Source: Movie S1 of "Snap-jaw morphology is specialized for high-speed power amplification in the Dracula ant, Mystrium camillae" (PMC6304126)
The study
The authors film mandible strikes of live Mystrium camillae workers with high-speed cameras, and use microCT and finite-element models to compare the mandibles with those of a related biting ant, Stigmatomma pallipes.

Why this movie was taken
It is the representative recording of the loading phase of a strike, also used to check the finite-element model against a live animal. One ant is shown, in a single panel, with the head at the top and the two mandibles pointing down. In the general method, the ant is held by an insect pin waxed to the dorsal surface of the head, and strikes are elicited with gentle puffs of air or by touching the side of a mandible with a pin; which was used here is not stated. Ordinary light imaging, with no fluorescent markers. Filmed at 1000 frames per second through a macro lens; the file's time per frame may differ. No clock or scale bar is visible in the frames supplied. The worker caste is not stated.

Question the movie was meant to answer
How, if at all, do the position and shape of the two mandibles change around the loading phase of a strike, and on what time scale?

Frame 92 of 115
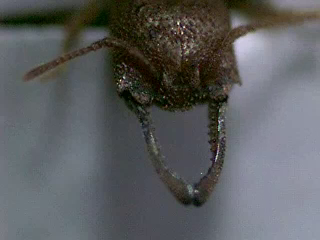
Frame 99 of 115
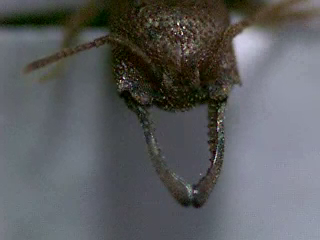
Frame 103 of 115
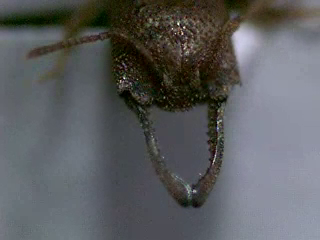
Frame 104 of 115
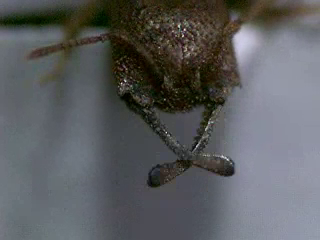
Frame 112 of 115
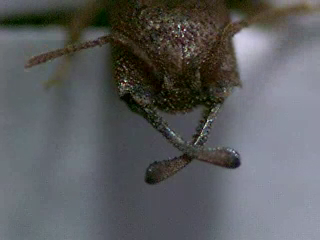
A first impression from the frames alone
Antennal withdrawal speeds up in the last milliseconds, while the jaws have nearly stopped, and reverses just after release. Seen: from about frame 95 to 105 the flagellum tip rises roughly twice as fast per frame as it did between about frames 60 and 92. Over the same time the arch stops lengthening. Withdrawal carries on briefly past release, and the return, from about frame 108, is faster than any part of the withdrawal. Inference: if withdrawal accelerates before a slip that jaw position does not foretell, the nervous system may time the release rather than wait for a passive slip. Alternatively, the antenna may follow muscle force that keeps rising after the jaw has stopped moving. Either would make the antenna an external readout of hidden loading. Speeds are read by eye from contact sheets, and projection could exaggerate the change.

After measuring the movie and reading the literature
Ant's antenna flicks back just before jaw snap
In one filmed strike of a Dracula ant, the one antenna that can be measured drifts backward while the jaws are loaded, speeds up about three-fold over the last three frames before the snap, jumps again just after it and then swings forward, but one strike cannot show whether this predicts or controls the release.

A Mystrium worker loads its snap by pressing the mandible tips together until one slips past the other. The first reader proposed that the antenna pulls back faster just before this slip, when the jaws have almost stopped, and then reverses.

What no tool here can supply comes first: repeated strikes, a second view, muscle recordings and a sure time base. The case is 1 of 1 strikes and one measurable antenna.

Within that limit, the core is real. I tracked the left flagellum through all 115 frames and removed head movement. Its tip rises at about 1.3 px/frame from frame 60 to 100, then at 4.5 px/frame from 100 to 103, the last frame before the mandibles cross. The fastest of 97 earlier three-frame windows is 2.35 px/frame, and a second measure at fixed columns also shows a more than three-fold rise. A two-line fit breaks at frame 100. The change is later, shorter and stronger than the reader's doubling from 95. The arch has slowed to under half its earlier rate, not stopped.

The reader also merged two events. The biggest withdrawal step, 10.5 px, falls between frames 104 and 105, after the snap. The upper head has just jumped about 2 px and the flagellum looks bowed, so recoil may contribute. The return starts at 107 and peaks at 11.2 px/frame into 113, about equal to the post-snap step.

Some results count against a special meaning. The other antenna also folds back but reaches its rear limit and blurs before the burst. Smaller bursts occur near frames 50 and 73-75. The flagellum foreshortens. Uneven playback is unlikely, since the leg tip shows no burst at 100-103.

The likeliest account is active withdrawal during loading with a quick last stage; active drive and protection are inferred. Neural timing of release and a readout of hidden muscle force are both untested. 'Last milliseconds' is unsafe: the paper reports loading of 0.66-3.7 s, yet contact to release here spans about 100 frames, so the file is probably thinned.

The source text returned nothing on antennal movement. Of its six figures, all opened, only Fig. 3a bears on it: antennae forward when unloaded, back when loaded. The closest paper opened is on snapping termites, whose antennae swing rearward in the last 47.5 ms of a 261 ms loading phase. What is left as new is one unreplicated time course in an ant. Gronenberg et al. 1998 on Mystrium, cited in a check, could not be read.

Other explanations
1. Ordinary antennal movement or response to the stimulus, coinciding with the snap (about 20%). FOR: n=1; earlier smaller bursts (2.4-3.4 px steps); stimulus not stated. AGAINST: largest run before release, and abutting it.
2. Projection or uneven thinning of frames (about 10%). FOR: flagellum foreshortens by about 10%. AGAINST: modest against a 3.5-fold change; the leg tip shows no burst over 100-103 and the jaws keep slowing. Codec unlikely: no keyframe within 100-105.
3. Mechanical whip from recoil (about 5% for the whole; about 50% as part of the 104-105 step). FOR: head jump of about 2 px at 103-104 and bowed flagellum. AGAINST: cannot act before 104; the lower head strip disagrees on the timing of the jump.
4. Antenna as a readout of hidden closer-muscle force, or proof that the nervous system times release: not testable here. A separately commanded antenna before a passive slip, a common motor programme, or coincidence would look alike.

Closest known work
PMC7289866 (opened): Pericapritermes nitobei snapping termite soldiers press the mandibles for 261.3 +/- 43.1 ms (n=10); antennae stay forward for 213.8 ms, then take 47.5 +/- 22.5 ms to turn rearward before the snap. Same: rearward antennal movement late in loading, ahead of a snap. Different: termite, not ant; discrete stages; no frame-by-frame speed, final burst or post-snap return in the passages read. Left as new: the frame-by-frame course in one Mystrium strike, with burst and return. It also cites a paper for Mystrium snaps being triggered by labral hairs.
PMC6304126 (source, opened): same movie, antennae undescribed in passages returned.
PMC3978267 (opened): Mystrium revision, cites Gronenberg et al. 1998 'Jaws that snap: control of mandible movements in the ant Mystrium', the most likely place for a prior description; not available in the tools, so unread.
PMC7924744 (opened by keyword): trap-jaw evolution; nothing matching in the passage returned.

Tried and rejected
First line-model tracker failed in optimisation. Threshold segmentation merged antenna with leg and head. Ridge tracking run forwards and backwards differed by up to 9 px in at least one unlocated frame, so overlays were checked by eye, a second column measure was added and the angle at 105 dropped. Right-antenna tracking after about 97 rejected: blurred, crossed by a leg. Recoil rejected as cause of the 100-103 burst (head regions move 0.25 px or less per frame then). Keyframes and uneven playback disfavoured for 100-103. Leg-tip positions around 112-114 not used: the flagellum overlaps the leg. Absolute speeds not given because the time base is unsure.

